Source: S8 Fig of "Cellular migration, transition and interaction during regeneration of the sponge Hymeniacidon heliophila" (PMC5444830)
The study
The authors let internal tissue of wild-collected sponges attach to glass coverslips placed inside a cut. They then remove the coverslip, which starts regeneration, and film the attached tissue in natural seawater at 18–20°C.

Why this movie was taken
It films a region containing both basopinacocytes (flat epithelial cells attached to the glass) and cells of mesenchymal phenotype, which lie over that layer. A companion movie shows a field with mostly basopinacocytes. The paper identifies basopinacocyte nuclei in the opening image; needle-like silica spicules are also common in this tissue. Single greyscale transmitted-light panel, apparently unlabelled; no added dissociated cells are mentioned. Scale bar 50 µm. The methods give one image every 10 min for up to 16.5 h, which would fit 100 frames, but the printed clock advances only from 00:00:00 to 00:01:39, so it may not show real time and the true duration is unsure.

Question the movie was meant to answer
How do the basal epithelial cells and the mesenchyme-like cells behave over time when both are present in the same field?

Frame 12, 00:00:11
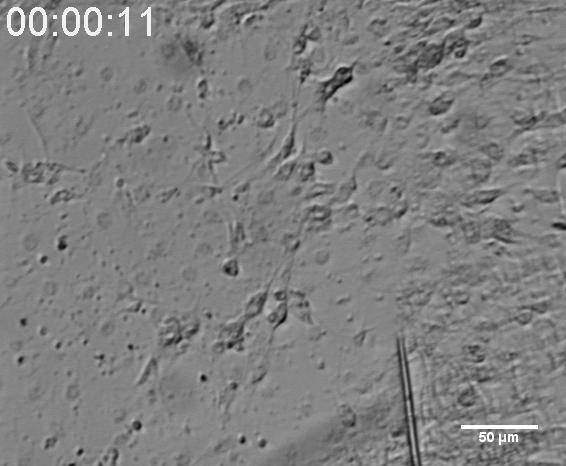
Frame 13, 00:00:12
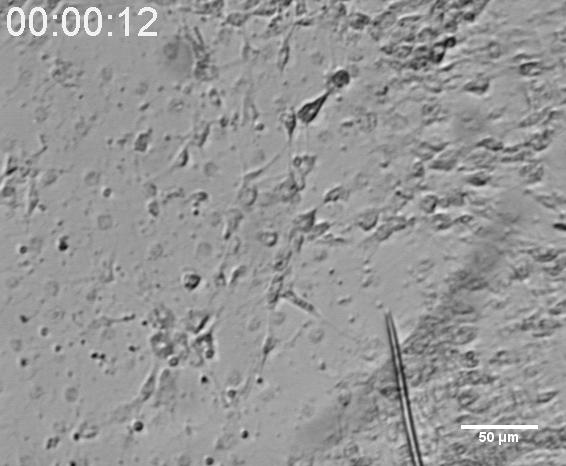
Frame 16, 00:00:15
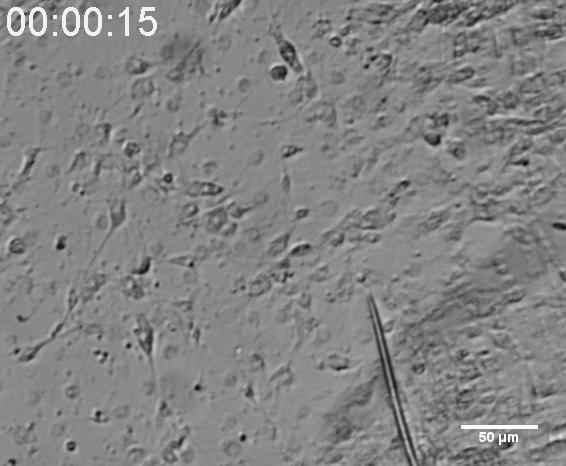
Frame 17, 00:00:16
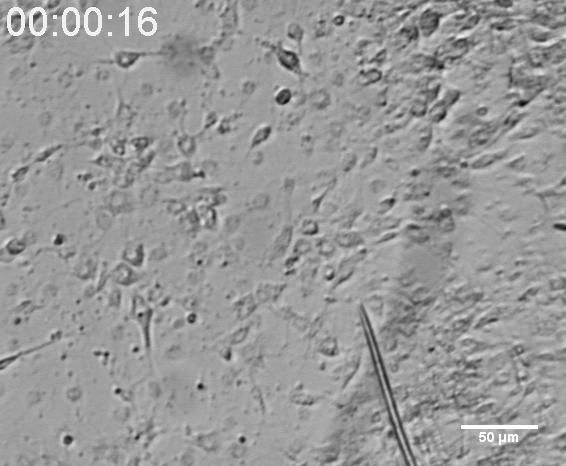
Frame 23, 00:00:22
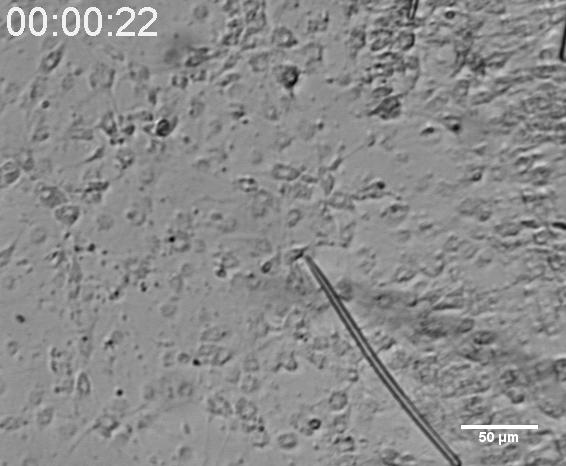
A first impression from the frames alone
Some basopinacocytes may retract in place into compact round cells, so part of the apparent mesenchymal crowd could come from the sheet itself. Seen: spaced pale discs dominate frames 1-6. By frames 20-34 the same area holds many separate, round, ring-like cells of about the same size (~10 µm), and the original disc pattern is almost gone while specks on the glass stay fixed. The notes also record one disc becoming smaller and darker before a branched cell reached it. Known: pinacocyte epithelial-mesenchymal transition is described in sponges. Inference: flat cells may pull in their thin margins around the nucleus, so a disc becomes a round cell without anything arriving. Immigration clearly happens too (frames 3-12), so the round cells probably have mixed origins. Discs hidden under cells are the main alternative.

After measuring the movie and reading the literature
Do flat sponge cells round up in place?
In regenerating sponge tissue, many pale discs marking flat basal cells stay visible after round cells appear among them; this movie cannot show whether those round cells crawled in or came from the flat layer, although the paper itself says that the flat layer turns into migrating cells.

The claim needs two tests: follow flat-cell discs forward to see whether they become round cells, and follow round cells back to their source. Neither gave a secure answer. Of 11 ring cells at frame 28, none could be traced securely to frame 16. Disc tracking to frame 40 returned 6 of 18 (10 of 18 with rounded values), against 13 of 40 random points. Neighbouring frames correlate at only 0.13-0.23 in frames 11-25, which is just when the rings appear.

What can be seen is simpler. Early frames show spaced pale discs, the nuclei of basopinacocytes according to the paper. From about frame 6, stellate and elongated cells advance over them, and by frame 24 ring-like cells of about 10 µm are common. The discs are not almost gone then: a rough detector gives 18 at frame 4 and 14 at frames 24 and 28. It then gives 7-9 at frames 36-45, and total objects fall back to 15-17. Those later numbers go against a simple reading in which immigrants are added to an unchanged sheet. The detector also takes specks and other cells.

Over frames 26-45, where motion is slower, I could follow 5 discs by eye. Four stayed discs; one, near (186, 354), became ring-like beside a dark cell, and its automatic return check failed. An earlier candidate, disc #29, has an identity gap at frames 21-23. Of eight measured tracks, three shrank by at least 1 px and two of these also passed the return check; one grew, one was contaminated and three changed by 0.5 px or less. Fixed specks keep their radius but gain contrast, so darkening of discs is not evidence. Cell margins are invisible, so retraction is untested.

The other movies do not help much. In S7, discs stay dispersed to about frame 70 and then clump, without measured shrinkage by a coarse test. S9 shows nuclei; in S10 added cells hide the layer.

The general idea is already the authors': Fig 11F-K is this movie, and the text says that basopinacocytes converted to a mesenchymal phenotype and mostly stayed basal (Figs 9, 12, 13). Flat endopinacocytes becoming spherical or amoeboid is described in Halisarca. Only the in-place rounding step is absent from the source passages I read. I infer that immigrants supply many of the early rings (about 55%), but the movie does not decide it.

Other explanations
1) Substantial in-place rounding of discs. For: one ring-like change near (186, 354) (1 of 5), disc #29 (identity gap at frames 21-23), falling disc count, no lasting rise in total. Against: 4 of 5 stayed discs over frames 26-45; discs still 14 at frames 24-28. About 20%. 
2) Immigrants only, discs hidden or displaced. For: cells visibly advance; rows where a ring arrives on a disc site. Against: small shrinkage in 2 of 8. About 20%; no ring was traced to a margin. 
3) Focus, illumination or detector error makes discs look like rings. Speck radius is constant, but speck contrast rises about 30%, and a disc row can look ring-like next to a dark cell. About 5% as the full cause.

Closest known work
PMC5444830 (source, opened): same movie and the same general claim, that basal epithelium contributes migrating cells by EMT. Left over: whether a disc rounds up in place first, which this movie does not settle. 
PMC4556153 (opened, passages): Halisarca dujardini; flat endopinacocytes become spherical or amoeboid and move into the mesohyl. Same kind of shape change; different species and pinacocyte type, fixed tissue. 
PMC13582140 (opened, passages): same species, later ectosome regeneration; says pinacocyte EMT is induced by collective mesenchymal migration, citing the 2017 paper and Costa et al. 2020 (J Morphol; not found in PMC search, not read). 
PMC8066720 (opened, passages): review listing pinacoderm disintegration under EMT. 
PMC4536211: not opened.

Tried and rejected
My first version is corrected in five places: I had said that seven of eight tracks shrank (it is 3 of 8 by 1 px or more, 2 of 8 with a passed return check); that 11/18 discs returned at frame 40 (6/18 strictly, 10/18 with rounded 5s) because I misread the printed columns; that 15/18 returned at frame 20 (16/18); that immigrants are the majority source (no ring was traced); and the interpretation, now 'cannot tell'. Also rejected: LoG detector in a check (threshold too high, missed most discs); fixed-position strips, which confuse drift with loss; a check track of #29, which slid to blank ground; contrast gain as evidence. The ring back-trace failed: lowest frame-to-frame correlations are 0.13-0.23 in frames 11-25. In the same test the disc detector mixed in specks and other cells. The S7 texture-radius test was not validated on a visible change, so its null does not count strongly. S10 cannot serve as a control.

